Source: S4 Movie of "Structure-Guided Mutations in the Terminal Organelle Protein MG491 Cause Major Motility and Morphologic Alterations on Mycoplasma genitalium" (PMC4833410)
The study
The authors solve the crystal structure of MG491, a proposed component of the cytoskeleton in the terminal organelle, a membrane protrusion involved in adhesion and gliding motility. They use the structure to design altered versions of the protein and test them in living bacteria.

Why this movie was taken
It is one of a set filming wild type and MG491 mutant strains the same way. This strain, mg491-ΔloopL2, is a null mutant lacking MG491, given back an allele missing residues 155–160, a large part of loop L2, which lies at contacts between MG491 subunits. Cells were grown overnight on a chambered slide and filmed in fresh medium at 37°C and 5% CO2 on an inverted microscope. Single greyscale panel, no fluorescent marker; the cells appear dark on a grey background. The methods give one image every 2 s for 2 min, which fits the 61 frames. Scale bar 5 µm; no printed clock.

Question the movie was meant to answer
How do cells carrying this MG491 version behave on the surface over time, including whether, how many and how fast they move?

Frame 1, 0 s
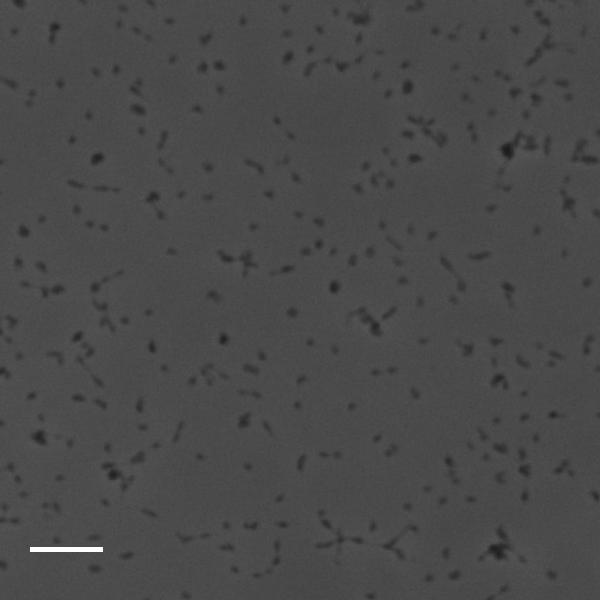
These are *Mycoplasma genitalium* cells, tiny wall-less bacteria that grip and glide on a surface using the terminal organelle, a protrusion at one pole. Adhesins at its tip bind the surface, and an internal cytoskeletal core is thought to transmit the force that pulls the cell forward, tip first. From other work, P41, the *M. pneumoniae* counterpart of MG491, sits in the bowl at the base of this core and connects organelle to cell body rather than driving gliding itself (PMC4669176); without P41 or MG491, organelles occasionally detach and glide off alone (PMC4923136). Here the only MG491 lacks most of loop L2, so the experiment asks whether disturbing contacts between subunits weakens that link enough to change how whole cells move.

After overnight growth, the cells have settled across the slide, mostly as separate bodies a little under 1 µm long, with a few dense clumps, so adhesion is probably not abolished. Several cells are drawn out, and some pairs are joined by thin threads, such as the pair below centre in the close-up; others form chains or branched groups. These could be late divisions, in which daughters stay connected, or stretched cells whose organelle and body are poorly coupled. The organelle itself is not resolved. A single frame cannot show gliding; displacement of cell-sized bodies relative to stationary neighbours will be the test.

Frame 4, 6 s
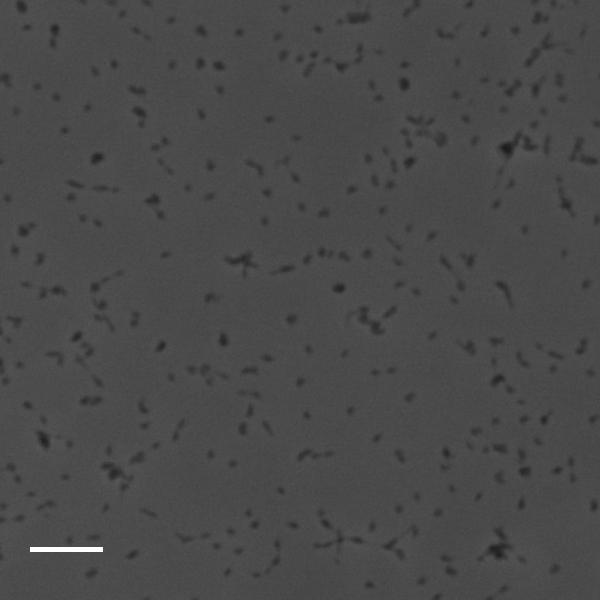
Many cells are gliding, so the motor works in at least part of the population. Because cell-sized bodies move, and organelles can glide even when detached, the more telling point is that organelles here still pull their bodies with MG491 lacking most of loop L2. Two single cells, left of centre in the field, approach each other in small steps of similar size at every image and end almost touching. Each covers roughly 0.7–0.9 µm in 6 s, or about 0.1–0.15 µm/s, close to the wild-type mean of 0.15 µm/s reported elsewhere (PMC2759538). Neighbours move in different directions while chains and the large clumps hold their places, which argues against stage drift or flow; the steady paths argue against simple jiggling.

Cells also change partners: a compact body in the lower left-centre separates into two cells about 1.5 µm apart, while another pair closes up. The first was probably two touching cells, or daughters pulling apart.

The branched groups and the thread-joined pair barely move. Perhaps their organelles pull against one another, or some are idle; the images cannot tell which.

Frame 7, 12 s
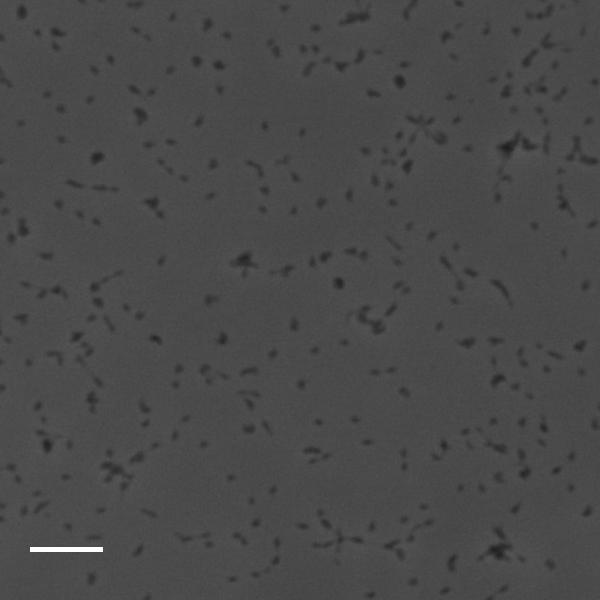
Gliding continues at about the same pace in many cells over the first 12 s. Beside the thread-joined pair, two touching cells part steadily and end about 2 µm apart, roughly 0.11 µm/s each if they share the distance. No thread is visible between them, so this looks more like neighbours leaving contact than division.

Circular gliding, common in *M. genitalium*, is already visible. Farther right, a lone cell moves about 0.7 µm while its heading swings clockwise, as displayed, through nearly 150°. Since 0 s it has turned about 310°, almost closing a loop less than 1 µm across, so its organelle delivers both thrust and a steady turn.

Not every cell moves: the thread-joined pair and several singles nearby stay put, either idle or firmly attached.

The curved, elongated cell right of centre lengthens by about 0.3–0.4 µm, its thicker end advancing while its thin end stays. Probably an organelle is pulling a body, or a daughter, that remains anchored; weak organelle–body coupling is possible, but one cell cannot show it.

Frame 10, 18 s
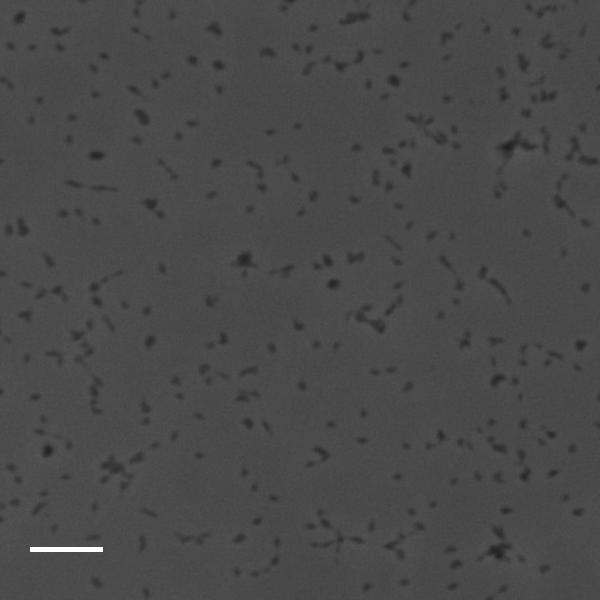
Circular gliding is established in some cells. Above and to the right of the curved, elongated cell, the lone cell closes a full clockwise loop at about 14 s and starts a second, covering about 1 µm in this interval at 0.15–0.2 µm/s on a circle 0.7–0.8 µm across. The single cell just left of the elongated one turns the other way: its long axis swings anticlockwise through about a quarter turn while it advances roughly 0.9 µm, so it steers as it glides rather than spinning in place. Both senses of turning therefore occur. In other work on *M. genitalium*, deleting MG217 altered gliding direction, and this was linked to the curvature of the terminal organelle (PMC4923136). Probably the organelles in these cells are bent and still pull their bodies despite the truncated MG491.

Contacts remain labile: an elongated body near the top separates into two cells about 1.4 µm apart, while another pair closes up.

Two larger, darker bodies creep only 0.3–0.4 µm; they may be dividing or stacked cells dragging more load. The curved, elongated cell barely lengthens further, so its stretching has stalled, and the thread-joined pair still holds its place.

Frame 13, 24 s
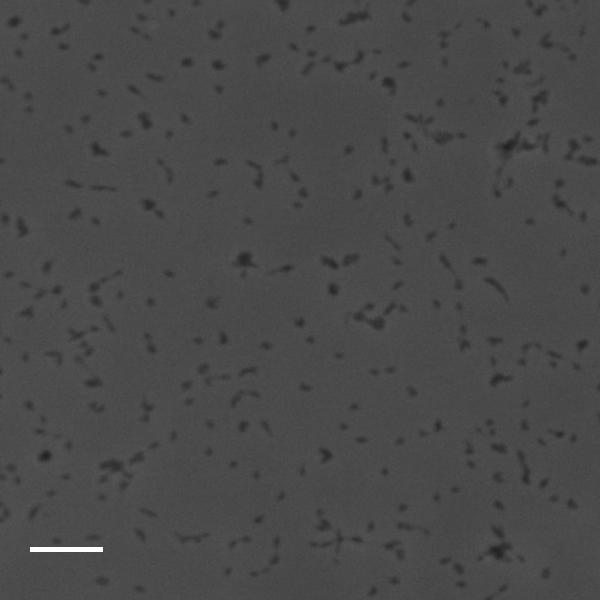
The curved gliding is sustained: the single cell beside the curved, elongated cell keeps turning the same way, its long axis rotating through roughly another quarter turn as it advances 0.8–0.9 µm. With the previous interval, its axis has turned about half a circle, which strengthens the case for steered gliding. Probably its organelle is still bent and still passes force to the body despite the truncated MG491.

Cells also meet. Two singles above the thread-joined pair converge and touch, and a small cell glides against the large, dark body in the upper part of the field, adding a lobe. At least some of these thicker bodies may therefore be touching or overlapping cells rather than single large ones. Near the centre, a rod-like body at the end of a branched group gives way to two compact cells, so some chains are probably only neighbours in contact.

The thread-joined pair and the curved, elongated cell neither advance nor stretch measurably, so they remain anchored or idle.

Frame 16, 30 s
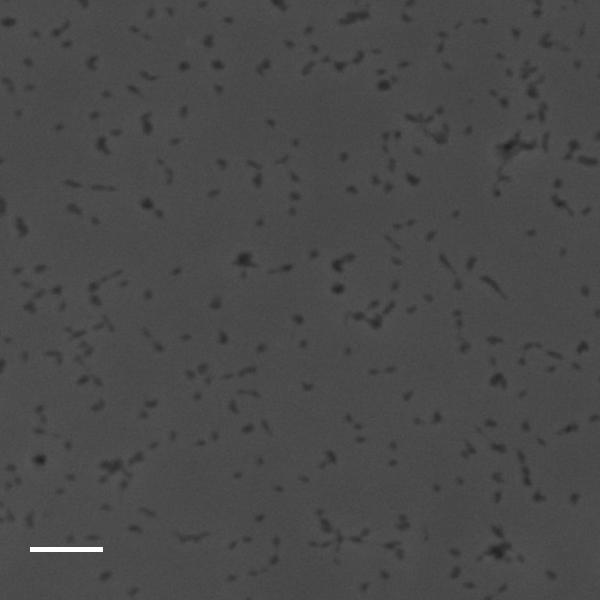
The gliding cells keep making and breaking contacts, so touching does not by itself immobilise them. A pair above the thread-joined cells, probably the two that met earlier, briefly forms one bilobed body and then parts into two small cells about 0.9 µm apart. Left of there, a thick, elongated body releases a cell that ends nearly 2 µm away, while the remaining part joins its neighbour in a V. The lobe on the large, dark body higher up also comes off as a separate small cell. Such separation within seconds suggests loosely touching neighbours rather than late division, although daughters completing separation cannot be excluded.

The single cell beside the curved, elongated cell swings its axis by roughly another 60–70° in successive small steps while shifting about 0.6 µm, so steered gliding persists with truncated MG491.

The thread-joined pair stays put. The elongated cell shifts only about 0.2 µm without lengthening, its thin end moving slightly too; whether its anchorage is loosening remains unclear.

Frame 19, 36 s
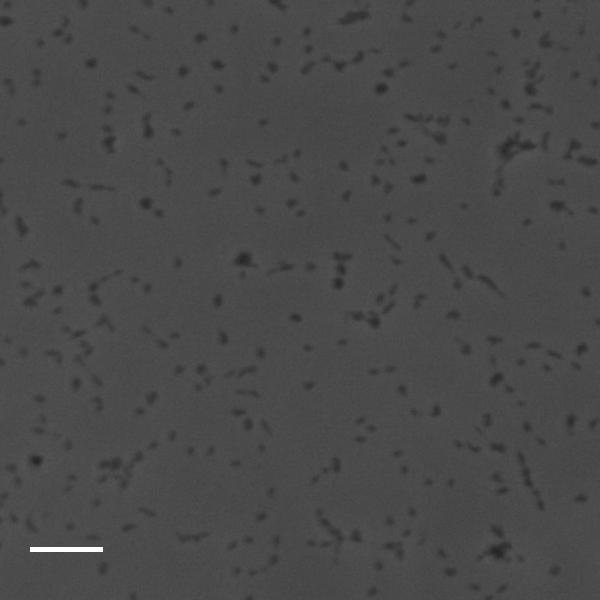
A gliding cell seems to stall or dock when it meets the curved, elongated cell. The single cell that has been circling beside it turns another 50–60°, advances about 0.6 µm and ends with its end almost against the elongated cell's thick end. If the sense stayed constant, its axis has now turned most of a full circle, so the truncated MG491 still permits sustained steering. The elongated cell's thick end shifts about 0.3 µm toward the newcomer while its thin end hardly moves, so that tail still looks anchored.

The small pair above the thread-joined cells widens from 0.9 to about 1.7 µm, mostly because one partner glides at about 0.15 µm/s while the other barely moves. Motor output therefore differs between neighbours.

Groups are also remodelled by gliding cells: near the centre, one part of the V-shaped body moves toward the round cell below it, and at lower right a single cell joins a chain's end. The thread-joined pair remains in place.

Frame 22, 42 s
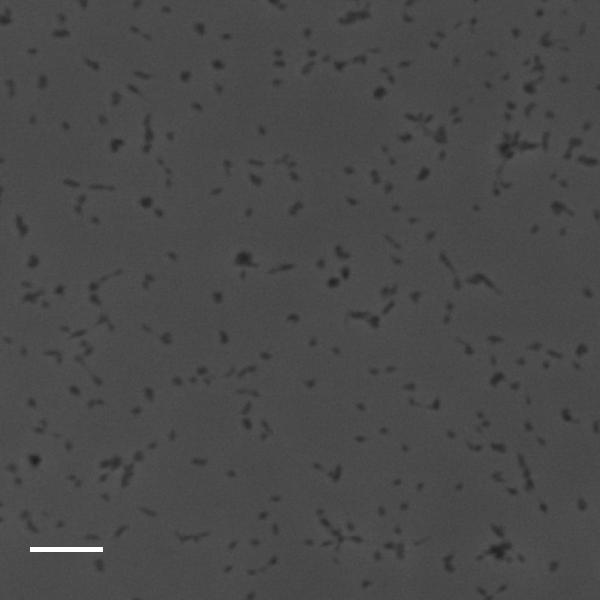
Contact does not stop the circling cell, so its apparent stall on docking now looks temporary at most. Its end stays against the elongated cell's thick end while its axis swings roughly another 60–70°, and the two form a bent body. Force generation and turning therefore continue in contact, although being pushed by the neighbour cannot be excluded. The elongated cell shifts only about 0.2–0.3 µm without lengthening.

Steered gliding appears elsewhere too. In the small pair above the thread-joined cells, one member follows an arc of 0.8–0.9 µm, about 0.15 µm/s, while its partner hardly moves. Higher up, a single cell covers about 0.9 µm at a similar rate toward a branched group. The speed has thus not visibly declined with the truncated MG491.

Groups stay labile: the stack near the centre loosens as its lower cells shift in opposite directions, and the lower-right chain loses its end cell. The thread-joined pair remains in place.

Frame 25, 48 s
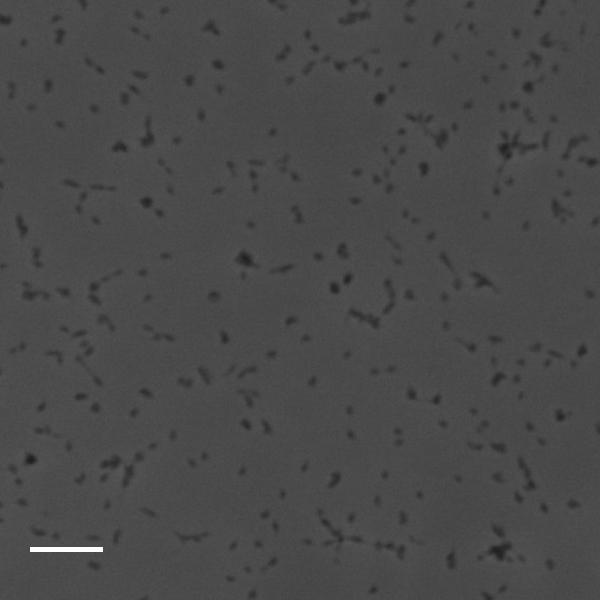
The circling cell now turns while pressed against its neighbour, so contact constrains but does not stop its gliding. It and the curved, elongated cell pass from one bent body to a fork, with two free ends near the thick pole. Most likely the circling cell has pivoted and slid alongside, although which prong is which cannot be resolved. The thin tail holds its place, consistent with anchorage.

Free cells keep their pace: a single above this fork covers about 0.8 µm in near-equal steps, roughly 0.14 µm/s, so truncated MG491 still sustains steady force output. Left of the thread-joined pair, a small cell closes to about 0.8 µm from a nearly static neighbour.

Just below the thread-joined pair, two close cells draw apart from about 1 to 1.9 µm in opposite directions, each slower, near 0.08 µm/s. Higher up, an elongated body swings round and resolves into two cells 1.2 µm apart. Neither separation leaves a visible thread, again favouring neighbours losing contact. The thread-joined pair stays put.

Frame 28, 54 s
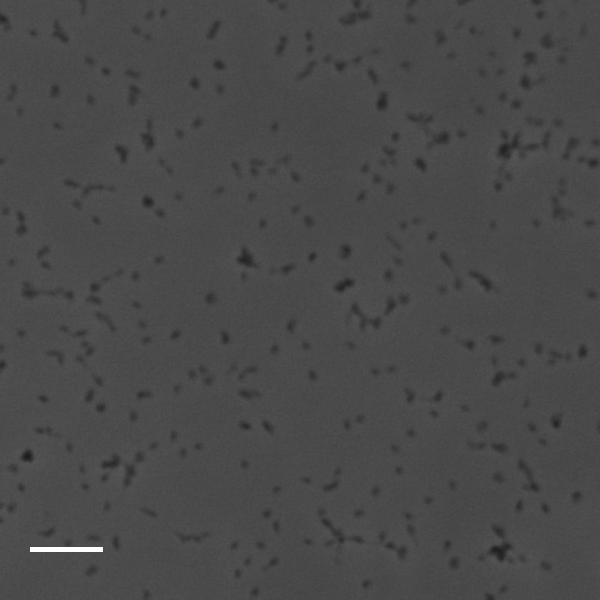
Pace and steering persist, and some of the close contacts are tightening. The fork closes: the extra prong folds against the curved, elongated cell, and the thick part shifts toward the tail. This supports the circling cell having slid alongside its neighbour, although the two outlines can no longer be separated. The thin tail still holds its place.

Two thick, dark bodies near the centre close from about 1.1 to 0.65 µm, each only creeping, while the small cell beside the large, dark body higher up presses back against it. Heavier bodies therefore still move, but slowly.

Above the thread-joined pair, a small cell travels about 0.8 µm (0.13 µm/s) around a nearly static neighbour without sticking. Farther left, two singles cover 0.5–0.6 µm on arcs bending the same way, again consistent with a bent organelle transmitting force with truncated MG491.

Below the two closing bodies, a chain loses its end cell as another single draws close to the remainder, so this chain was partly neighbours in contact. The thread-joined pair stays put.

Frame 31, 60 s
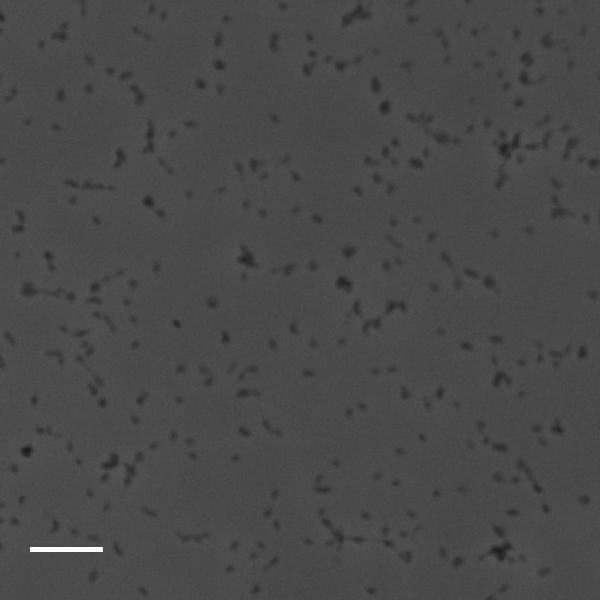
Gliding contact is reversible even for the tightest pair so far. The curved, elongated cell and the body folded against it were one outline at 56 s, show a notch at 58 s, and end as a rod and a thicker, rounder body about 1.4 µm apart centre to centre. The thin tail stays with the thicker body. Most likely the circling cell has slid free along its neighbour's side, although a constriction within the elongated cell is hard to exclude.

Free cells keep their pace with truncated MG491. Above the thread-joined pair, a small cell glides about 0.7 µm in even steps, roughly 0.12 µm/s, away from its static neighbour. To the left of the pair, another covers about 0.65 µm. The pair itself stays put.

Below the two thick central bodies, the U-shaped chain breaks into three pieces as its arms detach, so it was held by contact that moving members can undo. The lower thick body shortens and becomes lobed, which fits shifting, overlapping cells.

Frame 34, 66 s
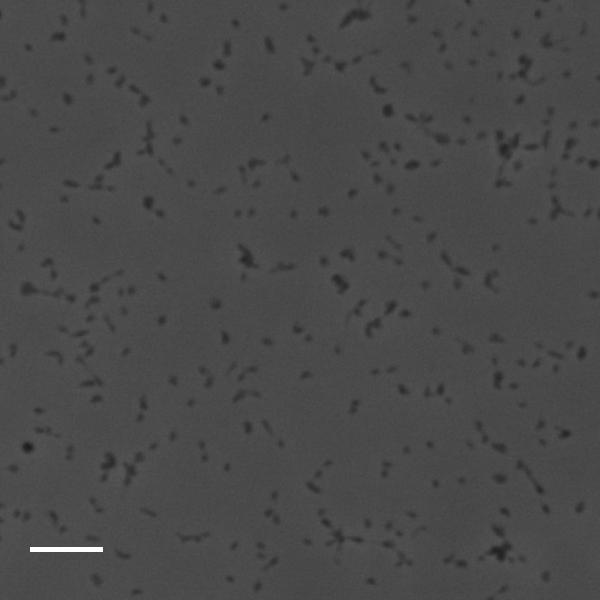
Separation of the tight pair holds, and the departing rod now meets new neighbours. The rod and the rounder body right of centre widen their gap from about 1.4 to 2 µm with no visible thread, mainly as the rod glides off. This favours two neighbours over one constricting cell. By 64–66 s the rod reaches the thread-joined pair and lies against its thread; the pair itself does not shift. The remaining body curves into a C, either a bending cell with its tail folded or two touching cells.

Steering can be very tight with truncated MG491. Farther down the field, one cell swings its axis through about 130° in 6 s while its centre shifts only about 0.4 µm, either circling very tightly or pivoting around an attached tip.

Free cells keep their pace: the single left of centre covers about 1 µm (0.17 µm/s). Meetings continue as well. Below right of centre, two singles about 1 µm apart merge into one compact outline and then reappear as a touching pair on a different axis.

The lower thick central body stretches into two lobes, strengthening the case for overlapping cells.

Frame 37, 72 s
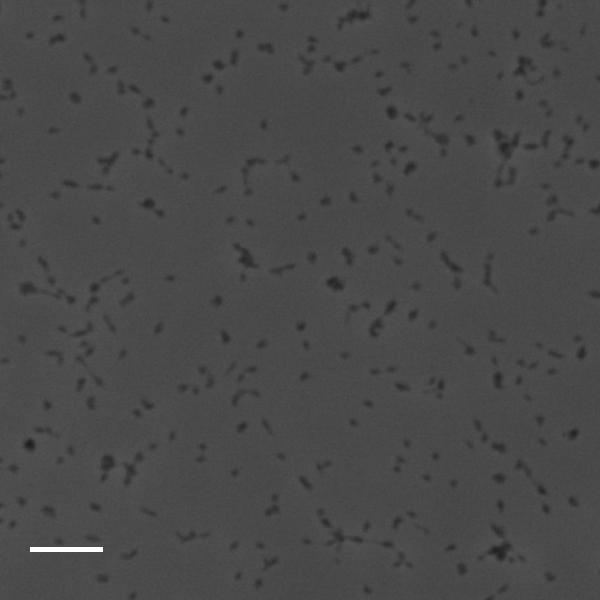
Gliding cells are closing contacts as well as breaking them, and one meeting reproduces a "thick body". Between the large dark upper-right clump and the tailed body to its left, two small cells about 1.4 µm apart converge until they share one outline. At least some thicker cells are therefore probably touching or overlapping neighbours. Another cell glides about 0.9 µm (0.15 µm/s) to the tailed body's edge, and right of centre a third covers a similar distance to reach a nearly static cell.

The rod that left the curved, elongated cell slides up against the upper member of the thread-joined pair, so that the two look like one longer body; the lower member stays in place. The C-shaped body opens into a straight, beaded chain as a small cell, which has glided down from above, joins its end. It is not the departed rod. The chain's thin tail stays fixed, and the beading favours several aligned cells over one bending cell, without excluding a flexible body.

Contacts also break: below centre, a touching pair separates to about 1.6 µm, each cell moving about 0.15 µm/s. After 72 s, speed shows no visible decline with truncated MG491.

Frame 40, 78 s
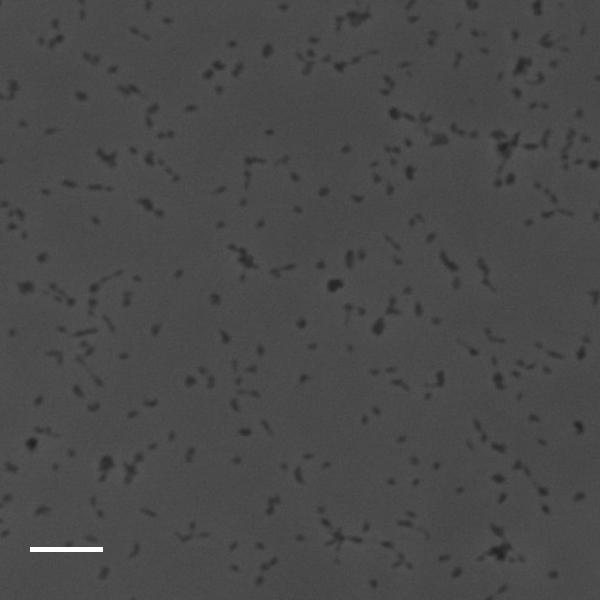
Very tight turning persists in one cell. The cell that swung its axis through about 130° at 60–66 s does so again, about 130° in the same sense and in successive steps, while its centre shifts only about 0.4 µm. Probably its organelle keeps a steady turn while the cell circles in a space smaller than itself, or pivots around a nearly fixed attachment; truncated MG491 does not prevent either.

Two nearby cells glide until they share one compact, darker outline, and another two lower down merge into an elongated body. These meetings further support thicker bodies as touching or overlapping cells. Two other singles close from about 1.6 to 1.0 µm, each at 0.12–0.13 µm/s, so pace is maintained.

Contacts also loosen: the left arm of an arched body separates from its other arm, and a touching pair at the bottom parts to about 1.3 µm. In the beaded chain, the upper end swings aside while the thin tail stays fixed, consistent with mobile members beside an anchored one. The rod docked on the thread-joined pair stays pressed along its upper member, which now looks thicker, while the lower member holds its place.

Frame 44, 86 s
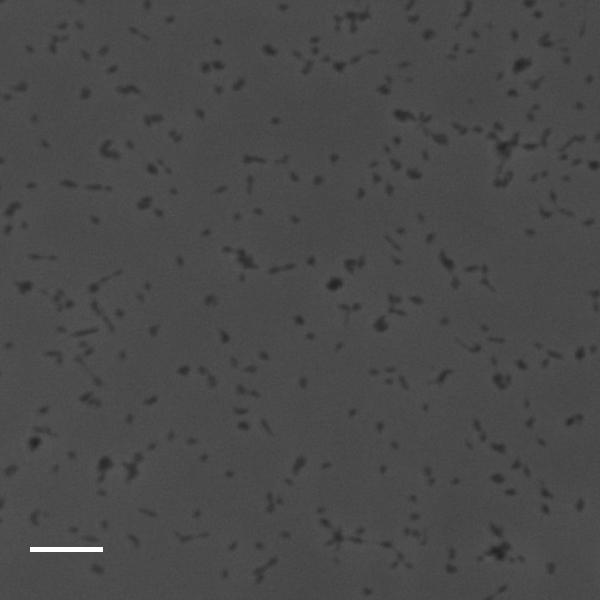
Gliding cells turn in both senses, with a bias toward anticlockwise as displayed that has been present since the first images. Of about 55 moving single cells that can be followed through this interval, 34 curve anticlockwise and 14 clockwise. In the sparse area above the large, dark central body, at least five are of the first kind. The cell just above and left of that body turns through about 230° in 8 s on a loop 0.7 µm across, at nearly 0.2 µm/s. Higher up, a small cell reverses its heading more slowly, and two others cover 0.9–1.0 µm on gentler curves at 0.11–0.13 µm/s. Meanwhile the lone clockwise cell seen from the start has made about six turns. Random jiggling would not give such steady curves. Probably each cell's organelle has its own lasting bend or asymmetric grip, which survives truncation of MG491.

Near the left edge, a compact body draws out within seconds into a dumbbell about 2 µm long with a faint bridge. Unlike the earlier threadless partings, this could be daughters pulling apart, although aligned, touching cells would look similar.

The beaded chain's upper end swings farther aside while its thin tail stays anchored, and the large clumps hold their places.

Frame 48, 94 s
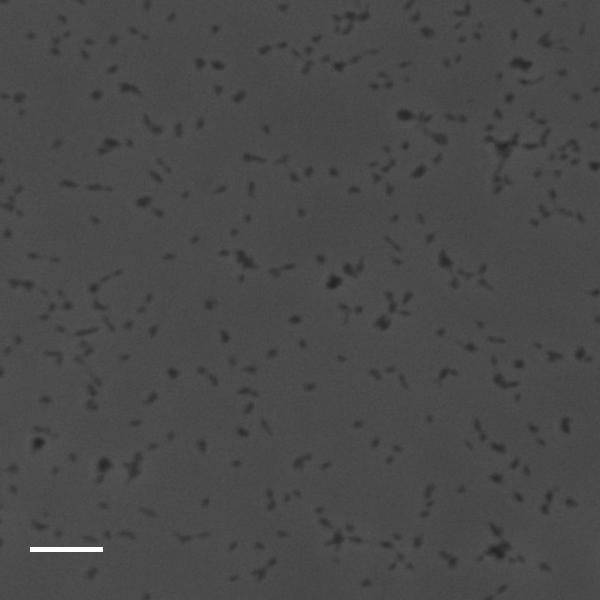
The anticlockwise bias holds, but a substantial minority turns the other way: of the moving singles that can be followed here, 41 curve anticlockwise and 15 clockwise. In the upper-left part of the field, a small cell near the left edge heads up, then left and down, covering about 1.2 µm (0.15 µm/s). A neighbour below it follows an arc of about 0.9 µm, and a single farther down turns its heading by about 90° over 0.8 µm, all anticlockwise. A thicker body nearby curves gently clockwise, as do some other cells. The cell beside the large, dark central body adds another 200° to the 230° of the previous interval, so it has completed a full circle, the clearest sign so far that one organelle holds its bend while transmitting force.

A C-shaped group closes into a ring and then collapses into a compact, lobed body within 8 s. Probably touching cells slide around one another, although one flexible cell curling up is possible. The swinging member of the beaded chain reaches the lower member of the thread-joined pair, bridging the two groups.

Near the left edge, the dumbbell stays about 1.5 µm between centres, its faint bridge persisting. Its extension has paused, so division remains unproven.

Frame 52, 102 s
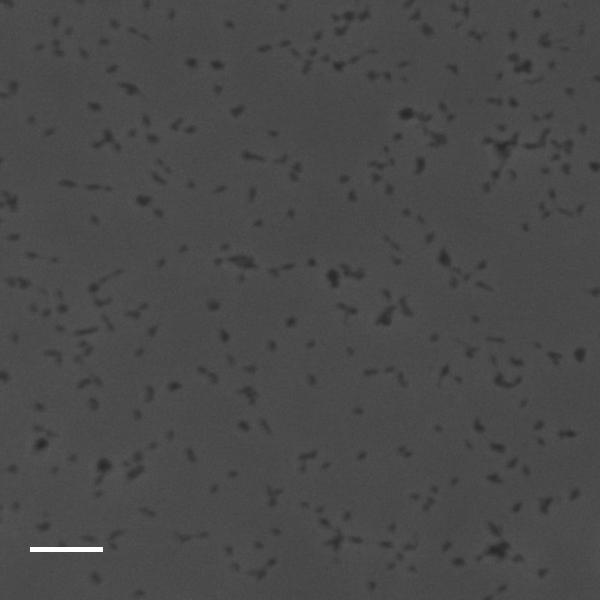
Circling is sustained in the same cells. The cell beside the large, dark central body bends through another 200° anticlockwise as displayed, covering about 1.1 µm (0.14 µm/s) and retracing nearly the same loop as before. Above and left of it, a smaller cell that has been circling since the previous two intervals also retraces its loop, 0.7 µm across, more slowly at about 0.12 µm/s. Two others travel about 1 µm on wider arcs at 0.12–0.13 µm/s. About a third of the singles that visibly curve still do so clockwise, so this is a bias rather than a rule. The truncated MG491 therefore leaves both propulsion and a cell-specific turn, probably set by organelle shape.

Below the dark body, a star-shaped group rearranges: its right-hand members align into one elongated body and separate from the rest, while others crowd onto the thick body. In the upper left, the body that had collapsed from a ring opens again into three arms. Movable, touching cells explain both better than single branched cells.

The dumbbell near the left edge roughly keeps its spacing and faint bridge, so it is stably linked or held rather than visibly dividing.

